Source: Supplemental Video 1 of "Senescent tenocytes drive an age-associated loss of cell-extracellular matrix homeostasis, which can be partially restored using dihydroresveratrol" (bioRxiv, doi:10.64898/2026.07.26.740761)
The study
The authors grow tenocytes (tendon fibroblasts) from the superficial digital flexor tendon of young, skeletally mature horses. They compare low-passage cells (passage 5 or below) with cells from the same animals passaged repeatedly in culture (passage 10 or above), and test cell behaviour, gene expression and matrix.

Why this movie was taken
It is the low-passage culture in a scratch assay; a companion movie shows high-passage cells. Cells were seeded on uncoated tissue culture plastic and given 72 h to form a monolayer, then switched to reduced serum (0.5 %) to inhibit proliferation. A 20 µL pipette tip was drawn through the layer to make an artificial wound. Single panel, greyscale transmitted light, no fluorescent marker or drug. Live imaging used a 20x objective at 37 °C and 5 % CO2, one frame every 30 min for about 72 h (141 frames in the file). No clock is printed. Scale bar 100 µm. The last frame is black apart from the scale bar; the paper does not explain this.

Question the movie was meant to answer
How do low-passage tenocytes at the two edges behave after scratching, and what happens to the cell-free area over time?

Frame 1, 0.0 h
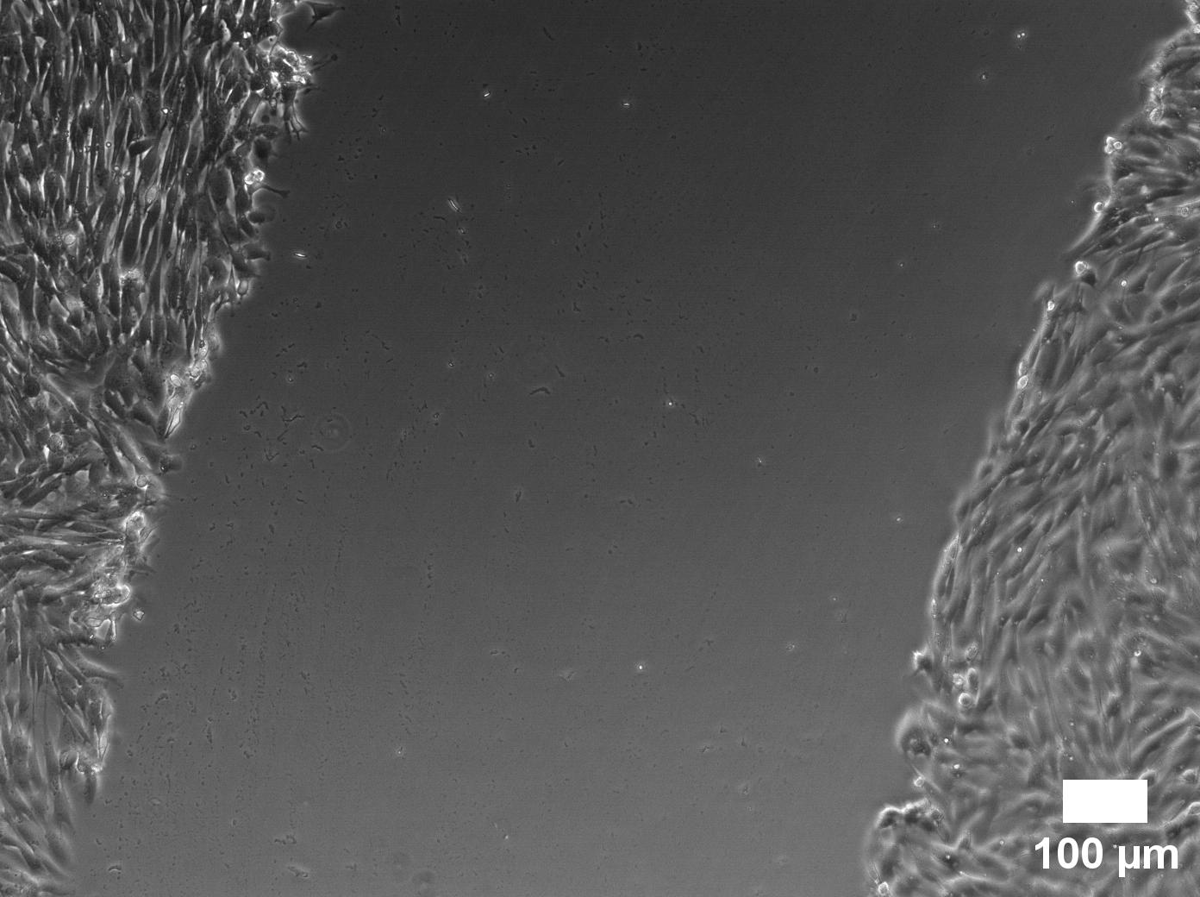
Tenocytes are the fibroblasts of tendon: in the animal they lie in rows between collagen fibres, which they make and maintain. In culture they are mesenchymal cells, usually crawling by actin-driven protrusion at the front, integrin grip on the substrate and myosin contraction at the rear. They touch one another through cadherin and gap junctions, but generally hold together less tightly than an epithelial sheet. Scratching removes neighbours on one side, which in other fibroblasts releases contact inhibition and lets edge cells polarise toward the free space. With serum at 0.5 % to restrain division, closure should mostly report migration, although some proliferation cannot be excluded.

Here the wound is fresh. Two dense sheets of slender, spindle-shaped tenocytes face each other across roughly 1 mm of plastic with almost no cells, only scattered specks. Within each sheet the cells align with their neighbours in local streams, as crowded elongated cells do, and many near the margins lie along the wound rather than pointing into it. The edges are ragged, with rounded, phase-bright cells and folded clumps, probably damaged or partly detached by the tip. Hardly any cell reaches into the gap, so organised migration has not visibly begun.

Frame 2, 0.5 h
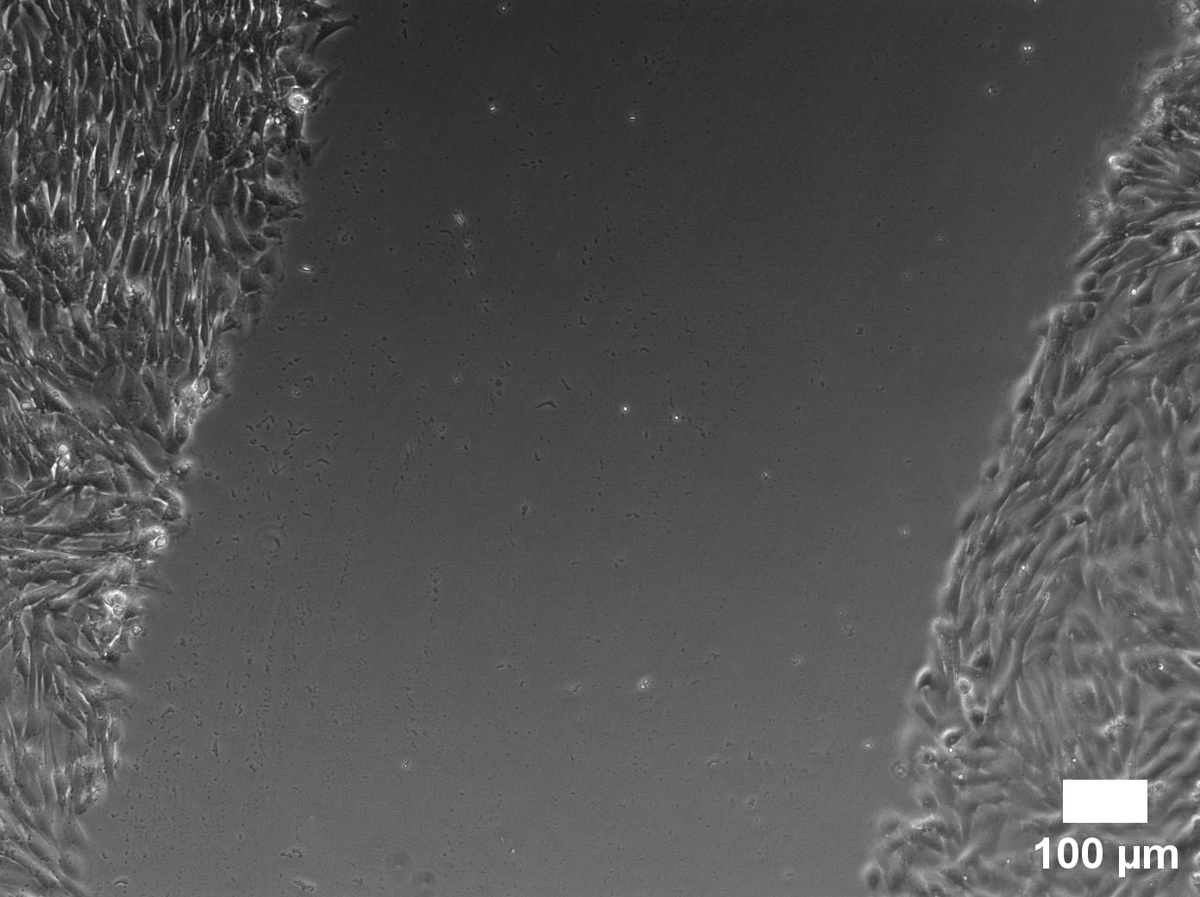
The margin tenocytes are starting to recover from the scratch by re-adhering and spreading, rather than by moving as a sheet. Several phase-bright, rounded cells along both edges have become flatter and darker or have gone. On the left margin, cells that showed short, blunt stubs now have broader, thin fringes over the plastic, probably lamellipodia from renewed actin polymerisation and integrin adhesion. Some missing bright cells may have washed away instead, which half-hour sampling cannot distinguish.

Once the whole-field shift is discounted, using the specks on the bare plastic, the left edge has gained only about 5–10 µm in places, and the right edge has barely moved. The spindle-shaped cells behind keep their streams, mostly parallel to the wound, so polarity has not visibly turned toward the gap. In other fibroblasts, protrusion likewise precedes movement of the cell body. So rapid a response needs no division, and the roughly 1 mm gap remains essentially open.

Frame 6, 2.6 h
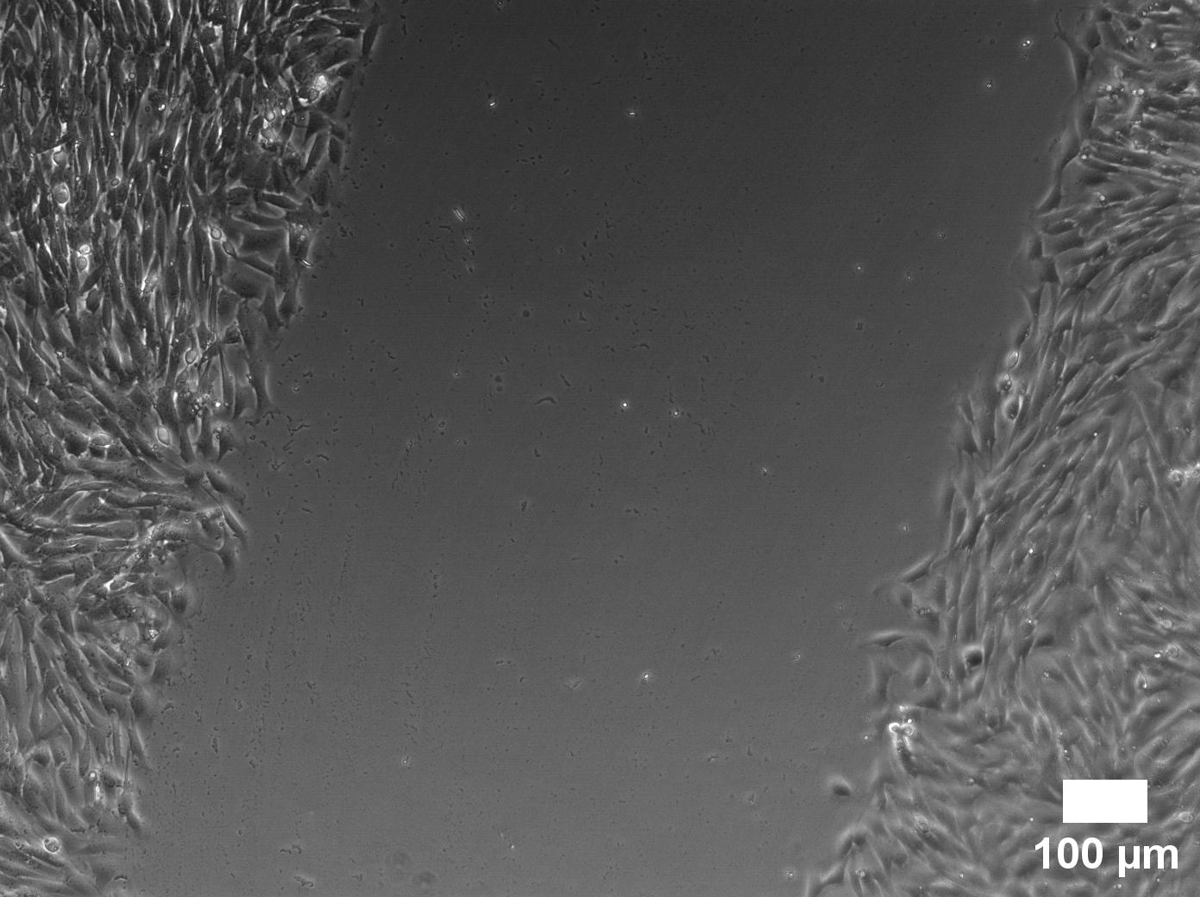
Both margins have moved from re-spreading to real advance, which the right edge has now joined. Measured against the stationary specks on the plastic, each front has gained roughly 30–65 µm in about 2 h, and more at the upper right, narrowing the gap by around 10%. The gain accumulates steadily from frame to frame.

The left-margin tenocytes have flattened into broader, more widely spaced cells, while those behind stay slender and packed. Crowding is thus easing from the edge inward, probably as lamellipodia pull the front cells outward and space opens for followers. Some cells now point into the gap, notably where a stream already ran toward it, but many at the mid-right margin still lie along the wound. The cells mostly remain in contact, with only a few projecting at the lower right, so the front moves as a loose sheet.

Rounded, phase-bright cells come and go within the left sheet. Some may be dividing, but others could be detaching, and migration plus spreading better explains this rapid, two-sided advance.

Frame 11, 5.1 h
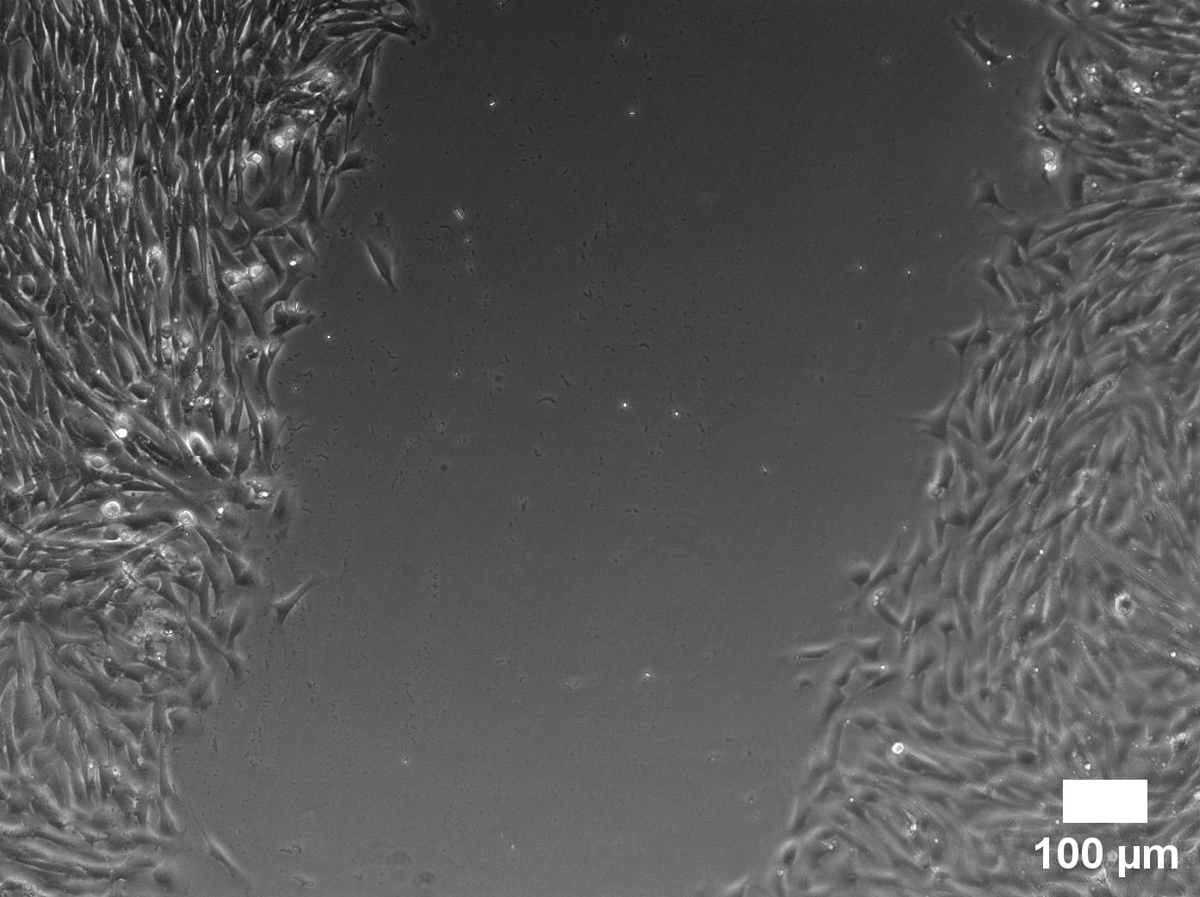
The margins are changing from a loosely connected front into a mixed one, with individual tenocytes now breaking away. At the upper left, one edge cell stretches into the gap on a thin tether by 3.6 h. By 4.1 h it is free and compact with a spread fringe, and it then elongates into a spindle lying roughly along the wound. Others project or separate at the lower left and along the right edge. This suggests that traction and rear contraction can overcome the cells' weak cadherin contacts. The first escapee travels only about 20 µm after release, so losing contact has not produced fast or strongly directed migration.

The right front advances roughly 35–65 µm, while the left gains up to about 75 µm toward its lower end but almost nothing along its middle stretch. The gap narrows by about 13%. Cells behind remain aligned in streams, so local orientation may be limiting advance. Rounded cells persist near the left edge, but division remains unproven.

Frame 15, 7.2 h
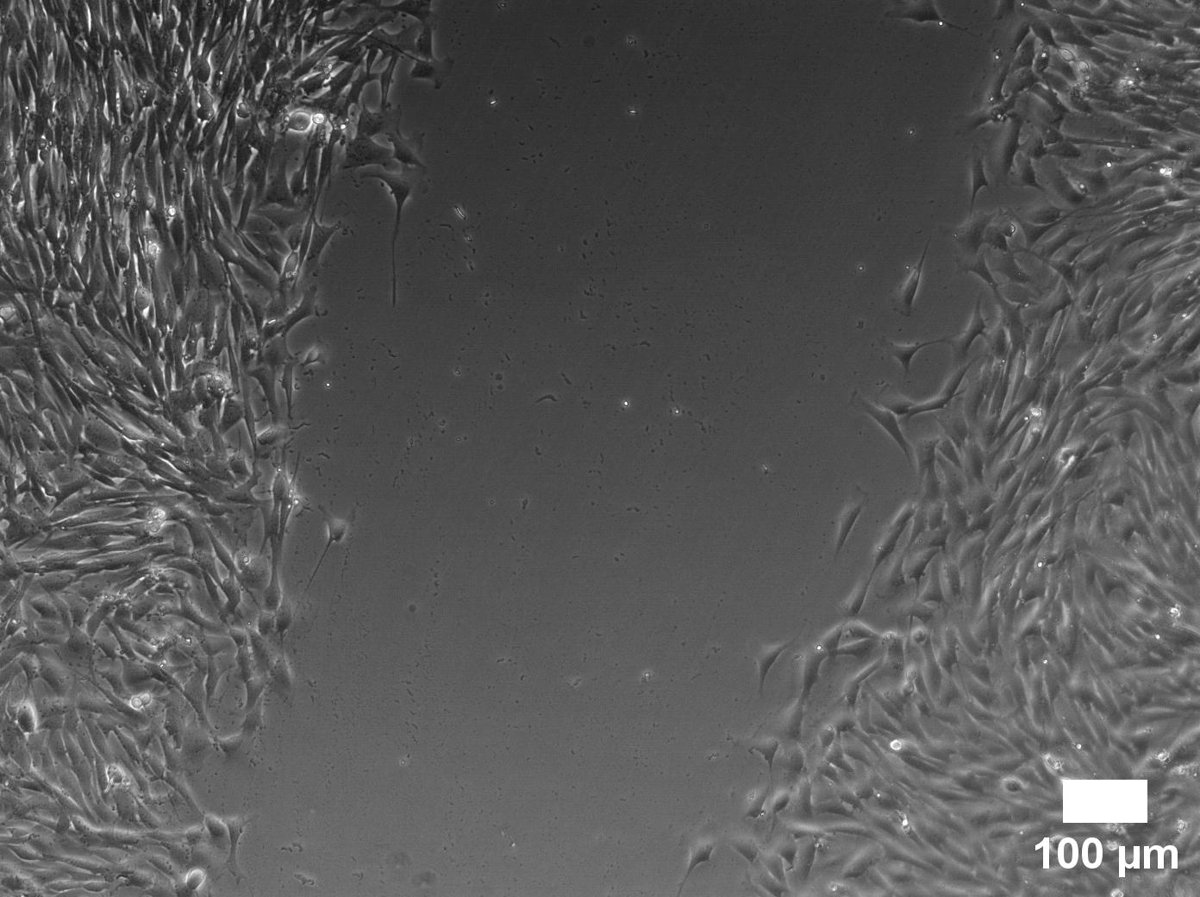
The front is loosening further as more tenocytes break away, especially along the right edge, but separation proves reversible. The first upper-left escapee swaps its spindle for a broad leading fringe and long tail by 5.7 h. It then heads along the wound and back toward the sheet, meeting advancing margin cells around 6.2–6.7 h. Its tail tip stays put while the body moves about 50 µm, so rear integrin adhesions probably release slowly. A second loner from the lower-left margin travels roughly 100 µm, mostly along the wound, qualifying my earlier impression that freed cells move slowly. Polarity without neighbours thus appears changeable, with little steady bias across the gap.

Both fronts still gain about 20–60 µm in many places, narrowing the gap by roughly 10%. The left middle again stalls, its cells lying parallel to the edge, consistent with alignment limiting advance. Within the left sheet, a rounded cell becomes a touching pair at 6.7 h, but by 7.2 h only a ragged, granular body lies there. That could be division or a dying cell, and such cells are too few to explain closure.

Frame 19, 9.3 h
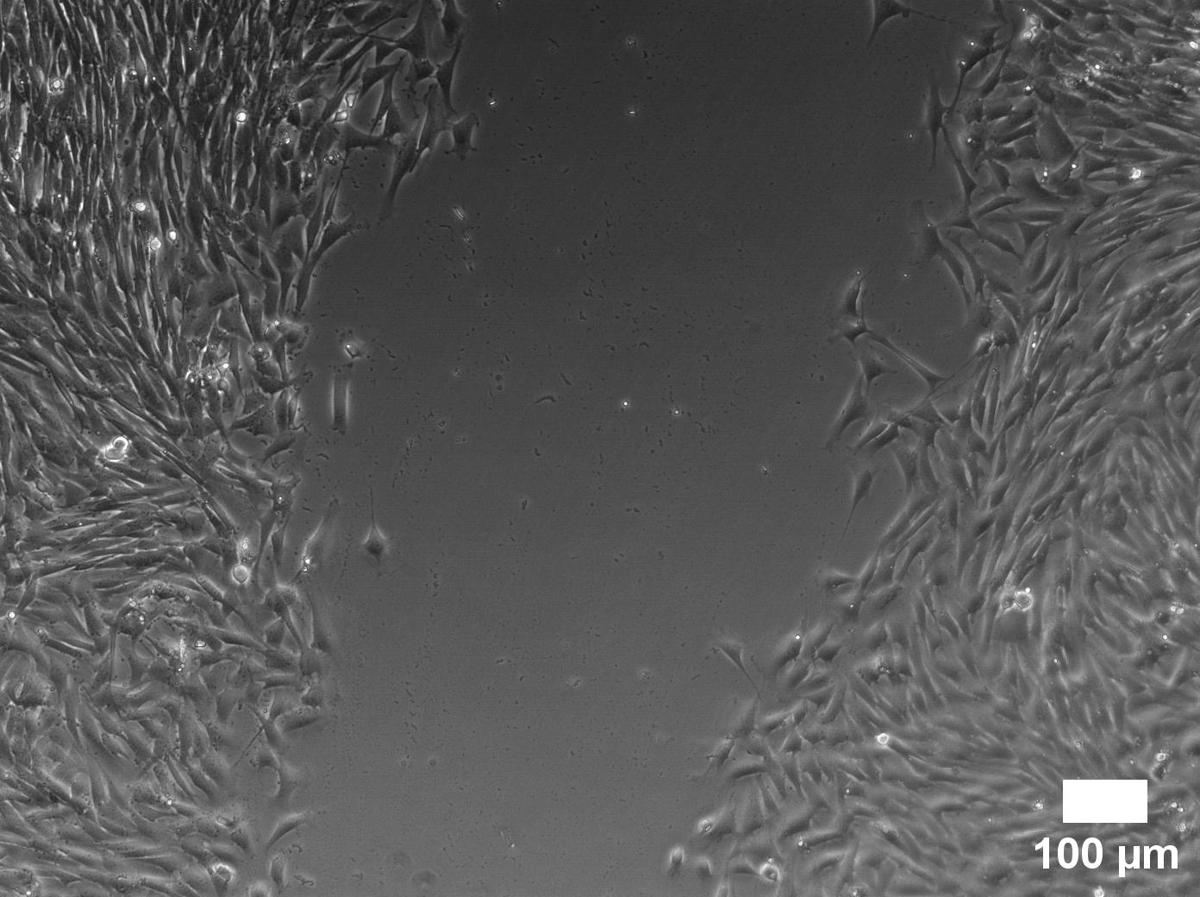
Both fronts keep advancing, roughly 20–80 µm, narrowing the gap about another 13%, fastest at the upper and lower ends of the wound. At the upper margins the tenocytes have flattened into a loose fan with open spaces, suggesting a contact network rather than a tight sheet.

Freed cells still change polarity, but two now make net progress into the gap. A right-margin loner crosses about 70 µm, then leads a chain of touching cells back to the sheet. The lower-left loner, tail downward at 7.2 h, sends out competing protrusions by 8.7 h, then trails a tail upward, having gained about 45 µm. It probably rebuilt its front and rear by local actin and myosin redistribution. Another right-margin spindle slides along the wound, so directional bias remains weak.

The left middle sheds a few cells but its sheet edge barely advances. Behind it, a cell rounds at 8.2 h, is ragged by 8.7 h and lopsidedly two-lobed by 9.3 h. That fits either mitosis or a blebbing, dying cell, and such events are too rarely seen to drive closure.

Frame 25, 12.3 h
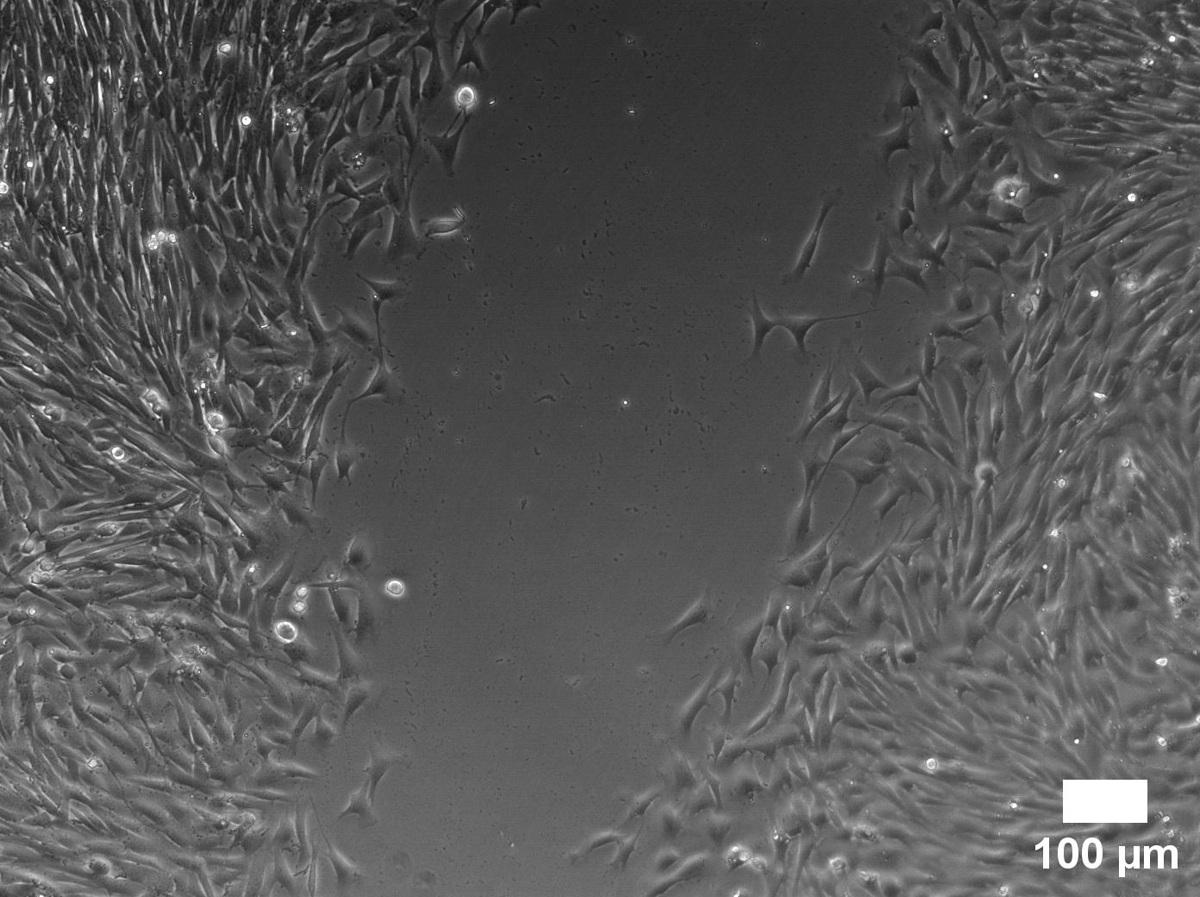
Closure continues by migration, but cells at the front now appear to divide as well. Both edges gain roughly 20–100 µm, narrowing the gap by about a fifth. The left middle, previously stalled, finally moves about 40 µm although its cells still lie along the wound, so alignment slows advance without blocking it.

On the right, two linked loners turn across the gap. Their leader advances about 100 µm, and its partner trails a long tail that probably reflects slow adhesion release. On the left, two touching cells advance together on a thin tether, so small groups can keep contact while moving.

The lower-left loner turns, hardly progresses after 10.8 h, then rounds up at 12.3 h. A nearby margin spindle rounds at 10.8 h and is replaced by two elongated cells at 11.3 h, consistent with mitosis. Other edge cells also round. Division looks less rare than I suggested, perhaps because crowding has eased, though the loner's own outcome remains open. By contrast, the cell that rounded deep in the left sheet at 8.2 h stays a single compact body through 12.3 h, so division there is doubtful.

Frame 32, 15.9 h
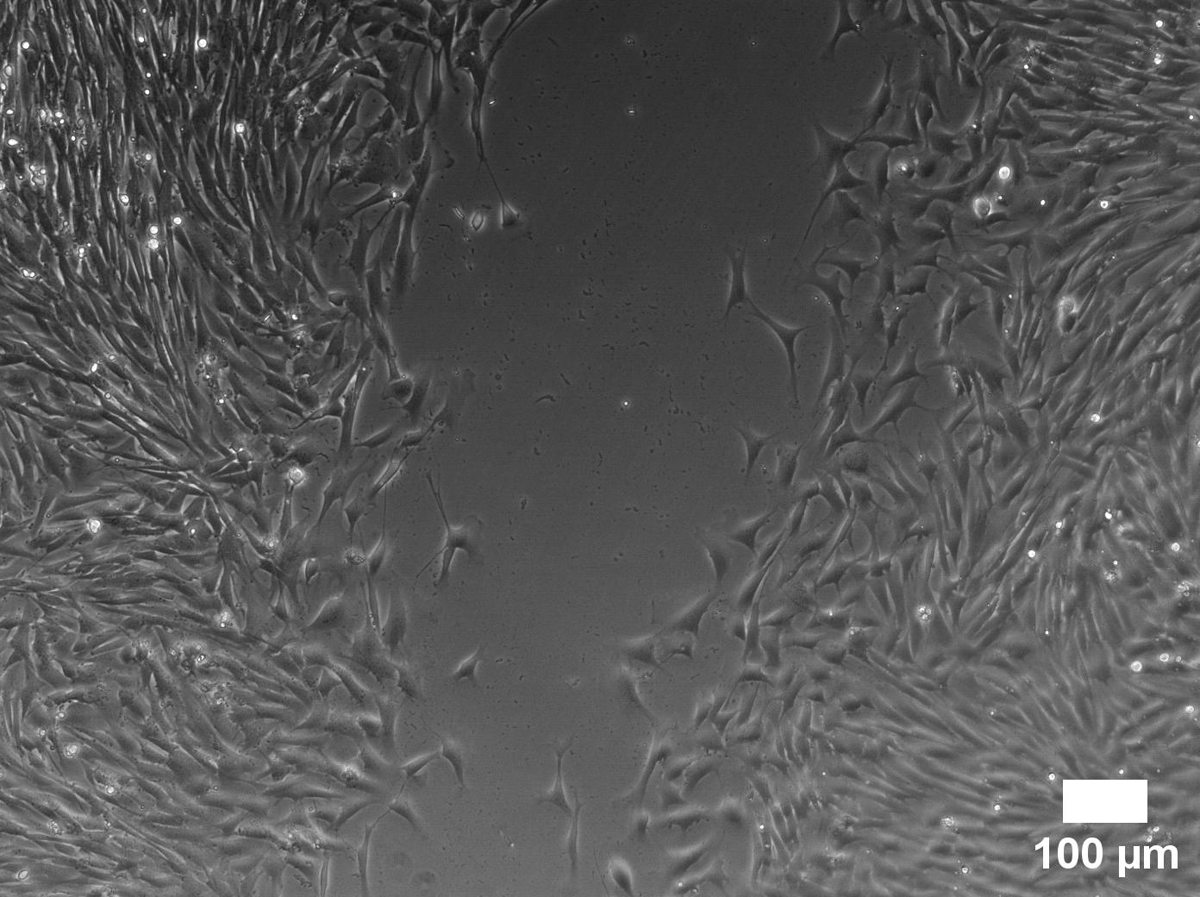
Closure remains mainly migratory, but dividing cells now appear to be seeding the gap as well. The lower-left loner that had rounded up stretches into a two-lobed body by 12.9 h and gives way to two cells at 13.4 h. This fits mitosis and answers the question left open. The likely daughters drift about 150 µm apart, mostly along the wound, so division adds dispersed cells without a strong bias across it. At the upper left, another front cell is a spindle at 12.3 h, round at 12.9 h, two-lobed at 13.4 h and two cells by 13.9 h. Division therefore continues despite low serum, in about 1 h per visible rounding.

Both fronts gain roughly 30–80 µm, narrowing the gap by about a quarter. The left front overtakes its tethered pair, whose link has parted by 13.9 h. On the right, the linked loners stay joined but largely stall while the sheet gains on them, so early pioneers do not necessarily lead closure. Toward the bottom, scouts from opposite margins are only about 130 µm apart.

Deep in the packed left sheet, clusters of small bright blebs increase from 14.4 h, possibly dying cells or debris rather than mitoses.

